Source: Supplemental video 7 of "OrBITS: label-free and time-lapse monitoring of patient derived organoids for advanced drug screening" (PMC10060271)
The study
The authors develop image-analysis software, based on a neural network, that finds and outlines organoids and spheroids in transmitted-light images, and test it for following growth and drug response over time.

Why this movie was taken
The network was trained on images from one instrument (Spark Cyto); here it is applied to phase-contrast images from another (IncuCyte S3, 4x objective). NCI-H460 human lung cancer cells are grown as multiple spheroids per well. Four wells (labelled I16, K16, L17, M14) are shown side by side; from the caption order they are presumably, left to right, vehicle, 2.5, 6.3 and 15.5 µM cisplatin. Coloured overlays are the software's masks: touching objects in different colours are segmented separately, in the same colour as one object. Below each well is a plot; by analogy with another movie of the paper, white is probably total mask area and green the area of a fluorescent dead-cell dye. Images every 4 h; the plot axes are unlabelled, with x probably frame number. No scale bar.

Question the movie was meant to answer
Can the software mask and follow spheroids in these images, and how do they behave over time at each cisplatin dose?

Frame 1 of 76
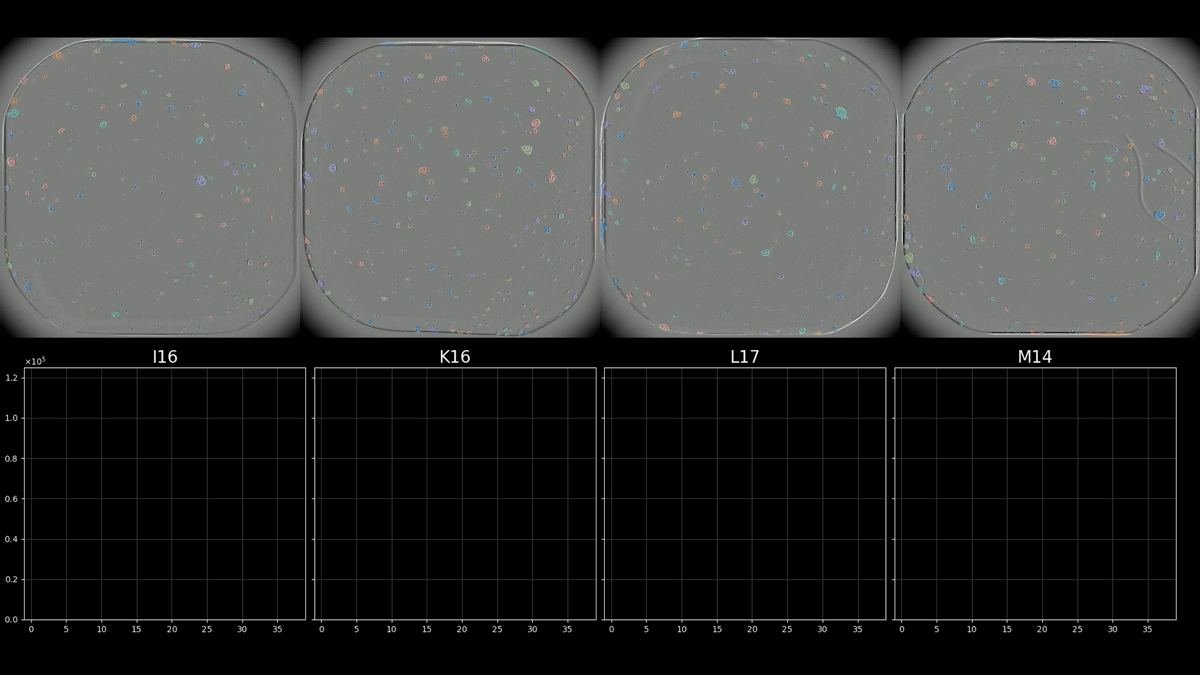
Each well holds NCI-H460 cells, a human lung carcinoma line, growing as many separate spheroids. Each spheroid is a small population that gains area as its cells divide and stay attached to one another, and neighbours can enlarge until they touch or fuse. The line is known to carry oncogenic KRAS, which favours proliferation, and wild-type p53. Cisplatin crosslinks DNA, mainly between adjacent purines; in other work this stalls replication and activates p53, so cells arrest and, if damage is heavy, die. The experiment asks how a presumed dose series, from vehicle to 15.5 µM, shifts that balance between growth and death.

At this moment the populations are at their starting point. Small, well-separated bodies are scattered through all four wells, ranging from specks that may be single cells or debris to compact clusters, with a few larger, lobed ones that probably began as cell aggregates. No dose effect is evident: the wells look broadly alike, although I16, the presumed vehicle, seems more sparsely seeded than K16 or M14, so each well is best compared with its own start. The plots are still empty, leaving dye-reported death unknown, and some masks along the well walls may not be spheroids.

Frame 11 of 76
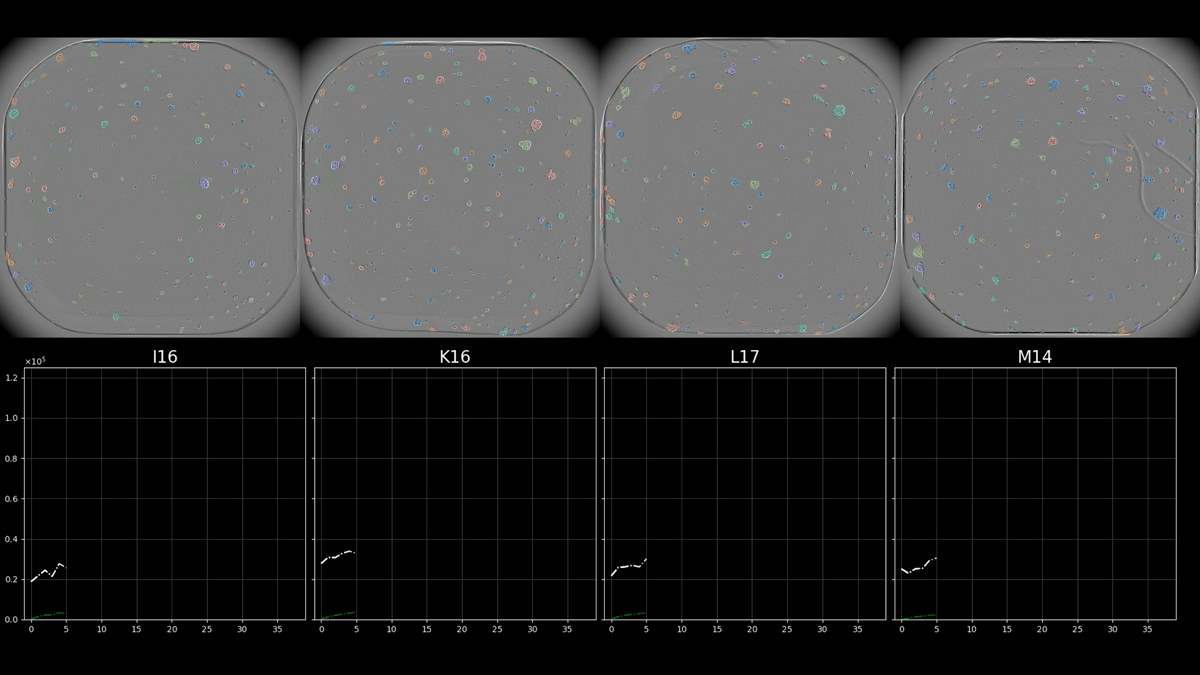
The spheroids in all four wells are enlarging, and cisplatin has not yet separated the doses. If each plot step is one 4 h image, about 20 h have passed. Total spheroid area has risen by roughly a fifth to two fifths in every well, with no order by presumed dose, and individual spheroids typically gain 15 to 20% everywhere. Most bodies in the open well floor stay in place and become slightly larger, so the gain probably comes mainly from cells dividing within them. Near the walls of L17 and M14 some neighbours also draw together and join, so cell adhesion is still active under drug. I16's jagged rise is partly unreliable because the mask along its upper wall comes and goes.

Growth under drug fits a delay: cisplatin must enter, form adducts and then meet replication before cells arrest, and arrested cells can still swell. The probable dead-cell signal rises slightly from near zero everywhere, including the presumed vehicle, and is no higher in M14. This suggests background death, perhaps from seeding, or dye uptake settling, rather than dose-dependent killing.

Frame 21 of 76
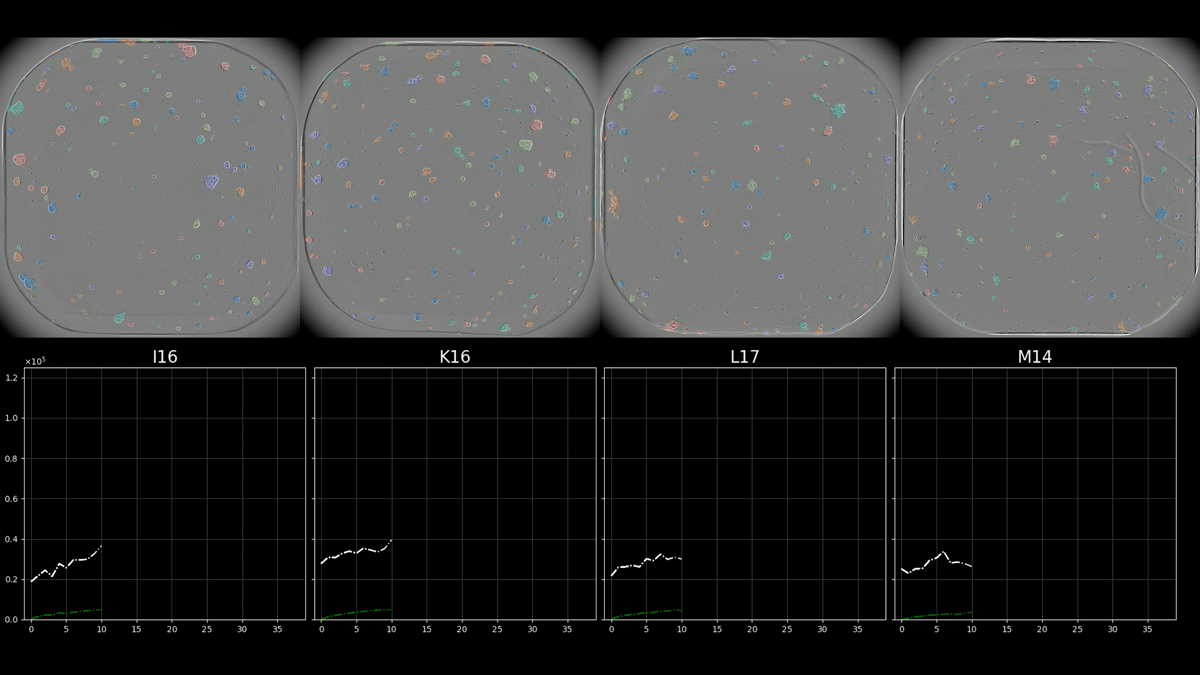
The wells now begin to separate by presumed dose, mainly through growth rather than dye-reported death. At about 40 h, I16's total area is nearly double its start, and its individual spheroids have typically gained about 40% in 20 h. K16's gained about 15% and L17's about 10%, while M14's gained nothing. Wall masks still inflate I16's total and K16's last jump, and M14's abrupt drop after step 6 is probably partly segmentation.

The probable dead-cell signal creeps up everywhere and is lowest in M14. This favours cells that have stopped dividing over widespread membrane rupture, as expected if cisplatin adducts stall replication and p53 holds the cell cycle. In other work, NCI-H460 cells kept in 5 µM cisplatin for six days raised p53 and p21, and 87% stopped in G2/M (PMC9687146). Shedding or compaction could also reduce area in M14. Arrested cells can still adhere: in L17, several separate bodies beside the wall gather into one irregular cluster, so that cluster's size reflects assembly more than division. In I16, two bodies against the wall merge into one rounded spheroid, which comes away from the wall.

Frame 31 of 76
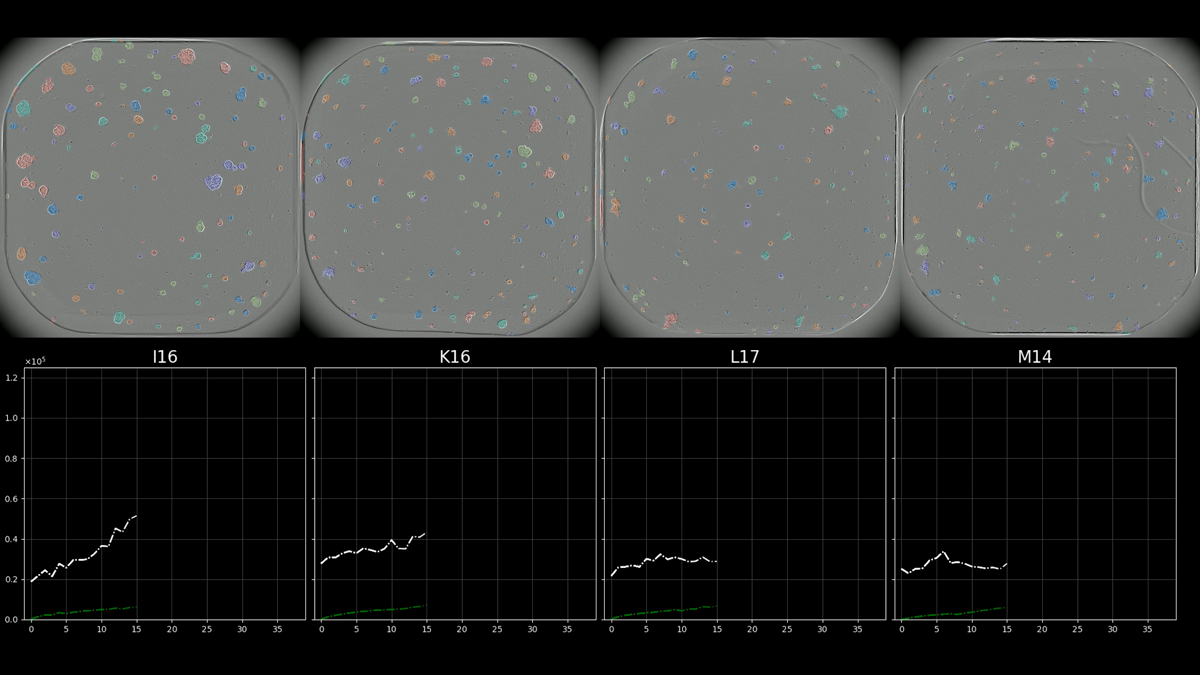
The presumed vehicle spheroids keep proliferating, while those at the higher presumed doses have stopped gaining area. By about 60 h, I16's total area has reached about 0.51 × 10⁵, some 2.7 times its start. Its individual spheroids have typically gained half their area in 20 h, so cell division within them is the likely source. Neighbours that meet also begin to fuse: a pair of lobed bodies near the side wall has become one compact mass. K16 rises less and unevenly; its spheroids gain about a tenth, and some of the total's later rise is a mask on its side wall. L17 stays near 0.29 × 10⁵, and M14 near 0.26, ending with a small uptick no larger than earlier flicker.

M14's probable dead-cell signal has climbed from the lowest to roughly match the others, which now qualifies my earlier reading of arrest over death. Relative to spheroid area, it is higher in L17 and M14 than in I16. Arrest probably still dominates, but some damaged cells may now be losing membrane integrity. A flat total could also hide slow division balanced by loss.

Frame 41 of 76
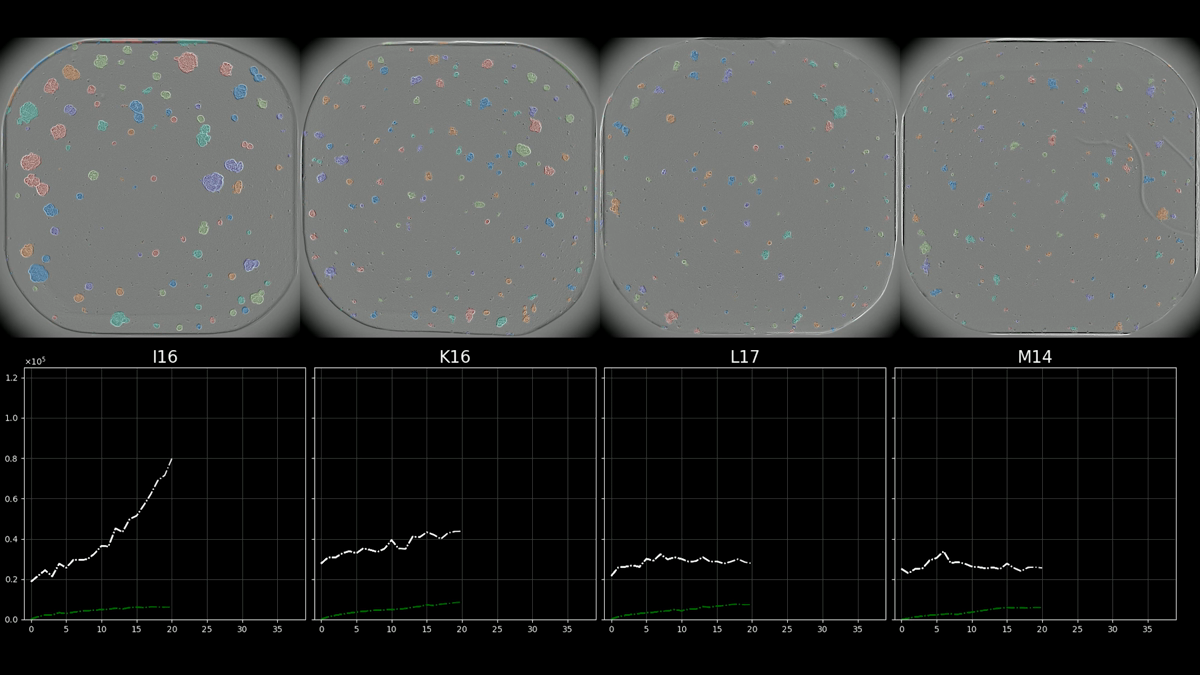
The presumed vehicle spheroids are in sustained proliferation, and neighbours that meet are fusing into single bodies. I16's area climbs from about 0.51 to 0.80 × 10⁵ over 20 h, with a returning wall mask inflating the last step. If spheroids are roughly round, that pace means volume doubles in about 20 h, plausible for most cells cycling without an obvious nutrient limit. Several two-lobed bodies round up, their cleft filling in, as expected when cells adhere and rearrange across the junction. Fusion enlarges single spheroids without adding cells, so total area is the better measure of growth here.

K16's total hovers near 0.42 to 0.44, but its individual spheroids still gain about 6%, so cisplatin adducts probably hold many cells in arrest while a minority may still divide or cells swell. L17 and M14 stay flat, and M14's uptick has gone.

The probable dead-cell signal levels off near 0.06 in I16 and M14 but creeps up in K16 and L17. Relative to area it is two to four times higher in the treated wells, though not ordered by dose. M14's plateau weakens my suggestion of mounting membrane rupture there; arrest with limited death fits better.

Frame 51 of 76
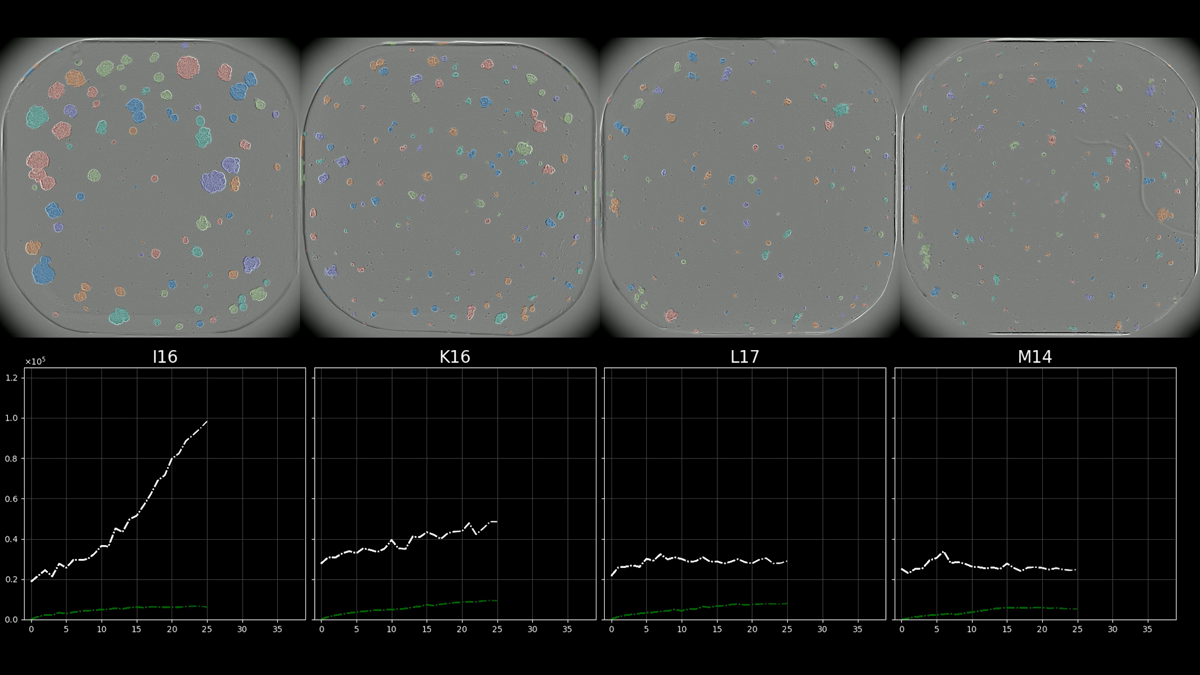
The presumed vehicle spheroids are still growing, but more slowly. Between about 80 and 100 h, I16's area rises from about 0.80 to 0.98 × 10⁵, a gain of roughly a quarter against more than half in the previous 20 h. Loss of much of the wall mask exaggerates the slowdown; individual spheroids gain about 35%, against 42% before. If spheroids are roughly round, total volume would now double in about 40 h, or nearer 35 h without the wall mask. Neighbours that had touched, including one pair near the side of the well, have merged into a single oval body. In other spheroids, oxygen and nutrients become limiting inside as size increases, so inner cells may be leaving the cycle, although merging and overlap also hide area. The flat probable dead-cell signal gives no sign of a growing necrotic core, but the dye may penetrate poorly.

K16's sharp peaks partly follow its flickering wall mask, but its spheroids still gain about 7%, so slow growth is real there. L17 stays flat, and M14 drifts slightly down in both area and dye signal, consistent with lasting arrest and little new membrane rupture, although lost dead cells or fading dye could lower the signal.

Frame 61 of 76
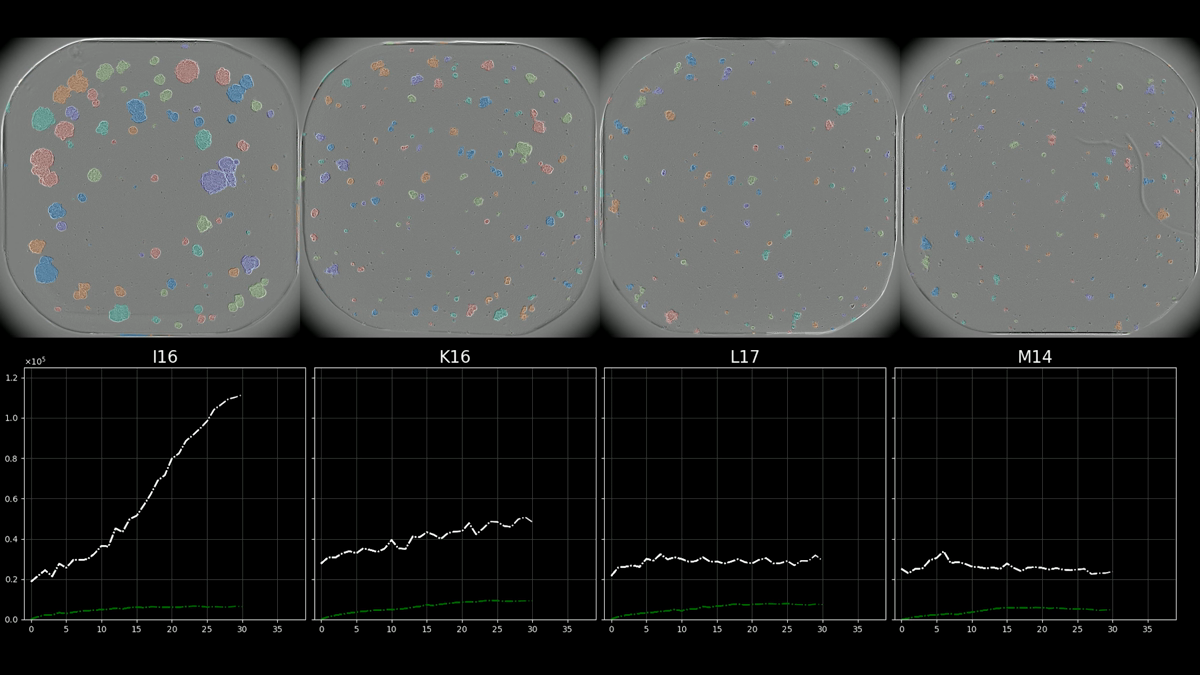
The presumed vehicle spheroids are nearing a plateau. Over 100 to 120 h, I16's area rises from about 0.98 to 1.11 × 10⁵, most of it early, and the last step adds almost nothing. If spheroids are roughly round, volume doubling has lengthened to perhaps 75 h. A flickering mask along the lower wall blurs single steps but not the overall slowing: individual spheroids now gain only about a tenth. Division probably now occurs mainly in outer cells while crowded inner cells rest, although medium depletion would look similar. The level dye signal still gives no sign of rising death. Large neighbours now touch and share masks, and some still show clear boundaries, while a chain of three near the side wall is slowly losing its clefts. Slower fusion of larger bodies fits the viscous-drop model, whose time constant rises with radius (PMC7387529).

K16 and L17 end within their flicker, consistent with continued arrest; individual K16 spheroids gain about 3% and L17's nothing. M14's small drop is spread over many faint bodies and is no larger than earlier flicker, although a loose cluster near the wall loses part of its mask briefly. Its dye signal gives no sign of a late death wave.

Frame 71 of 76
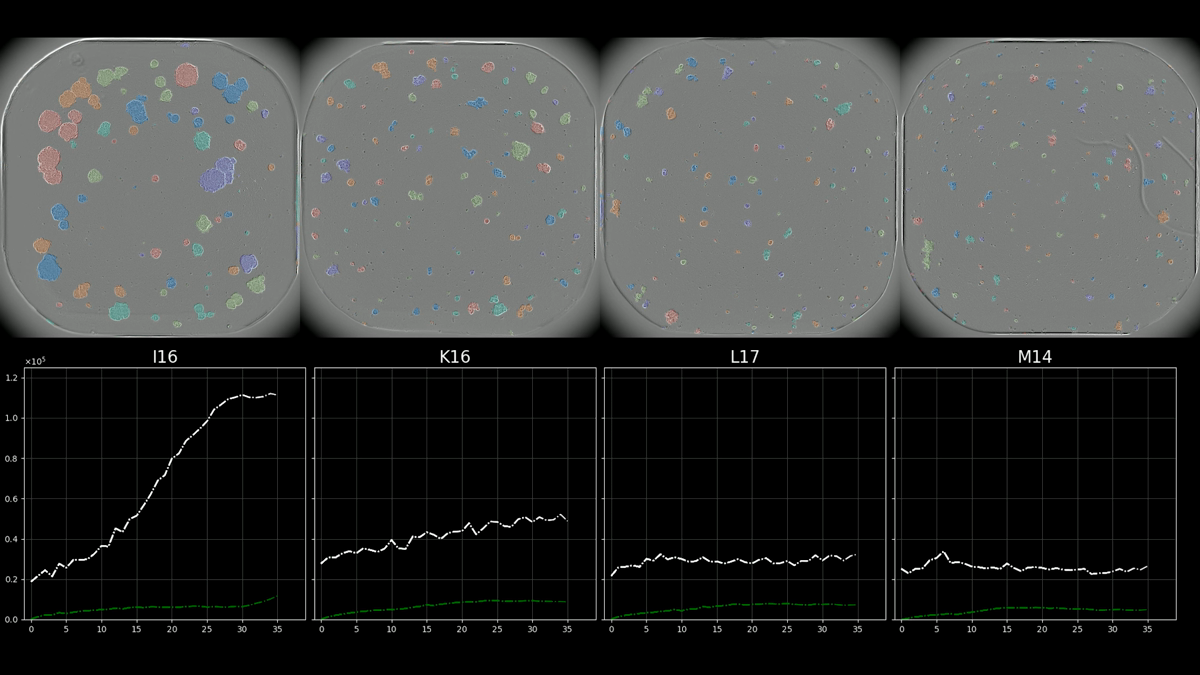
The presumed vehicle spheroids have stopped expanding, and some of their cells now appear to be dying. Between about 120 and 140 h, I16's area stays near 1.11 × 10⁵, while its probable dead-cell signal, flat since about 60 h, climbs from about 0.06 to 0.12. Growth had been slowing well before, but the full stop and the first dye rise come within one or two images of each other, so their order is not resolved. Small spheroids stop along with large ones, so exhausted or acidified medium is a likely cause; oxygen-starved cores could add to it. Area may hide continued division if deaths balance it. A few specks collect beside the largest cluster, so some cells may be shed. Several recent contacts still show boundaries, but the chain near the side wall continues to smooth toward one body.

The dye signal stays flat in the treated wells, which argues against a general imaging shift and fits their smaller, mostly arrested populations consuming less. Relative to area, I16's signal remains below theirs. M14's slight recovery is spread over many bodies, and L17's small rise is close to flicker, so neither establishes regrowth.

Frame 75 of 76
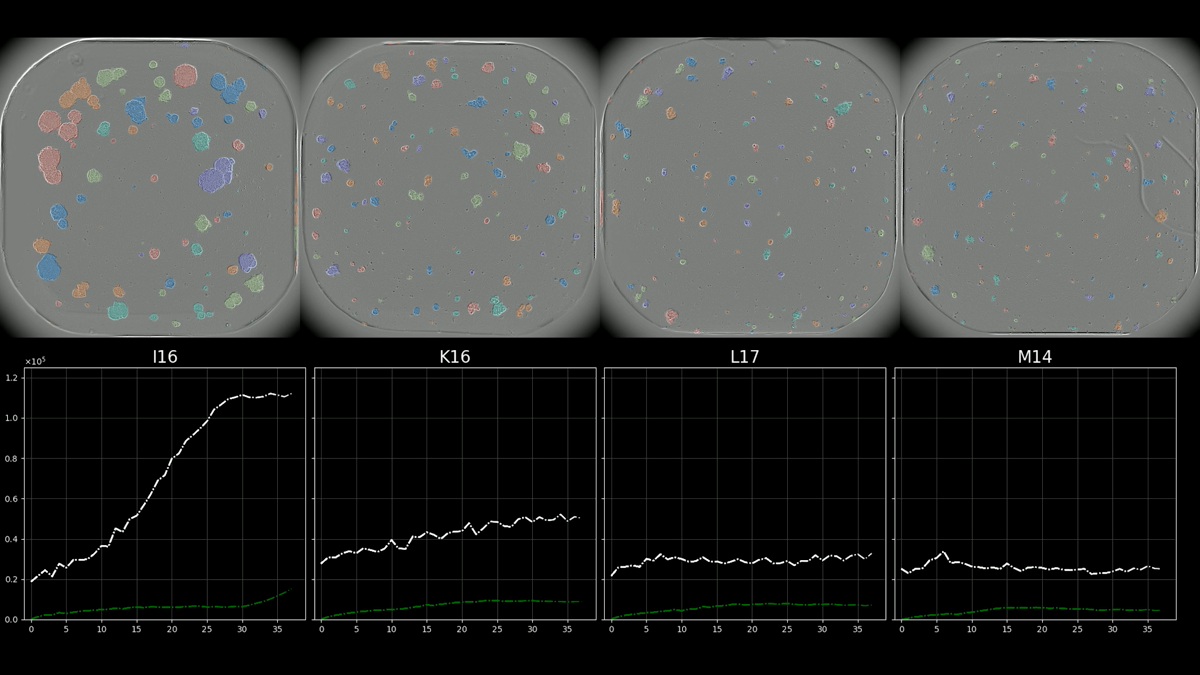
Cell death in the presumed vehicle well is continuing to rise while its spheroids remain at full size. Over these last 8 h or so, I16's area stays near 1.12 × 10⁵, about six times a start that wall masks had inflated, but its probable dead-cell signal climbs from about 0.12 to 0.15, no longer a brief uptick. The large spheroids keep their outlines and positions over this interval, so most dying cells probably remain lodged within them, although specks nearby suggest some shedding. Exhausted medium and starved cores remain the likely causes, but these images cannot separate them.

The treated wells barely change in area or dye signal. M14 ends near its starting area, L17 about 1.5-fold and K16 about 1.8-fold above theirs, consistent with lasting arrest at the higher presumed doses and slow residual growth in K16. In M14, the two loose clusters beside the wall draw together into one compact, rounded body, so cells at the highest presumed dose can still adhere and probably contract even though the population does not grow. Relative to area, I16's dye signal now approaches the treated wells', so late death there probably reflects overgrowth and would blur a drug comparison based on death alone.

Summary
Each NCI-H460 spheroid gains area when its cells divide and stay attached, or when it fuses with a neighbour. Cisplatin crosslinks DNA, which is known to stall replication and cause arrest or death. For about the first 20 h, spheroids in all wells enlarged alike, probably because damaged cells need time to arrest. Between 20 and 40 h the wells separated: individual spheroids typically gained about 40% in I16, the presumed vehicle, 15% in K16, 10% in L17 and nothing in M14. I16's total rose from about 0.19 to 0.37 × 10⁵ at 40 h, 0.80 at 80 h and 1.11 at 120 h, before levelling off. K16 climbed slowly from 0.28 to 0.51, L17 stayed near 0.3 after early growth, and M14 ended near its start at 0.25. In I16, neighbours that met early fused into rounded bodies, so the number of separate masks fell from about 100 to under 60. The probable dead-cell signal stayed low under treatment, so lasting arrest fits better than mass killing, although division balanced by loss remains possible. From about 124 h, I16's dye signal more than doubled, to 0.15, without shrinkage, probably through overgrowth.

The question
The movie answers it partly. The software masks most visible spheroids on this second instrument and follows total area well enough to resolve growth, slowing and plateau. If the well assignment is right, growth falls with dose: final area is about 6, 1.8, 1.5 and 1 times the start, and spheroids followed individually from 40 to 148 h end at about 3.3, 1.3, 1.0 and 1.0 times their area. The two highest doses probably differ mainly in how early growth stops. Masks on well walls, which make up perhaps a fifth of I16's starting area, intermittent masks and touching spheroids merged under one mask (frames 61 and 75) limit accuracy. Without manual outlines, replicate wells or consistent identities, the movie does not establish segmentation accuracy or tracking of individual spheroids.

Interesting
First, spheroids near the walls shift toward the well centre, while central ones largely stay. After 40 h the typical shift is about 4% of the well width in I16, 2% in K16, 1% in L17 and almost none in M14, although a few wall bodies in M14 had moved earlier. I am fairly sure of the movement, not its cause. K16 bodies move while growing little, so pushing off the wall by growth is not enough; cells may pull on surrounding matrix or on one another, or roll down a curved base. Tracking centroids with beads in any matrix, with and without myosin inhibition, would separate these.

Second, vehicle growth slows for a day or more, then stops at nearly the same time as dye-reported death begins, in small and large spheroids alike. That favours medium exhaustion over starved cores alone, with moderate confidence. Refreshing medium at 100 h, and sectioning for hypoxia, Ki-67 and cleaved caspase-3, would test this.

Third, treated wells have similar, low dye signals across a presumed sixfold dose range, and their spheroids still gather and join; in M14 two loose clusters become one rounded body between frames 71 and 75. Arrested but living, adhesive cells explain both. In other work, 5 µM cisplatin made NCI-H460 cells senescent, with most stopped in G2/M (PMC9687146). Confidence here is moderate, since dye may fade or dead cells detach. EdU, p21 and senescence staining, then drug washout, would show whether arrest is reversible.

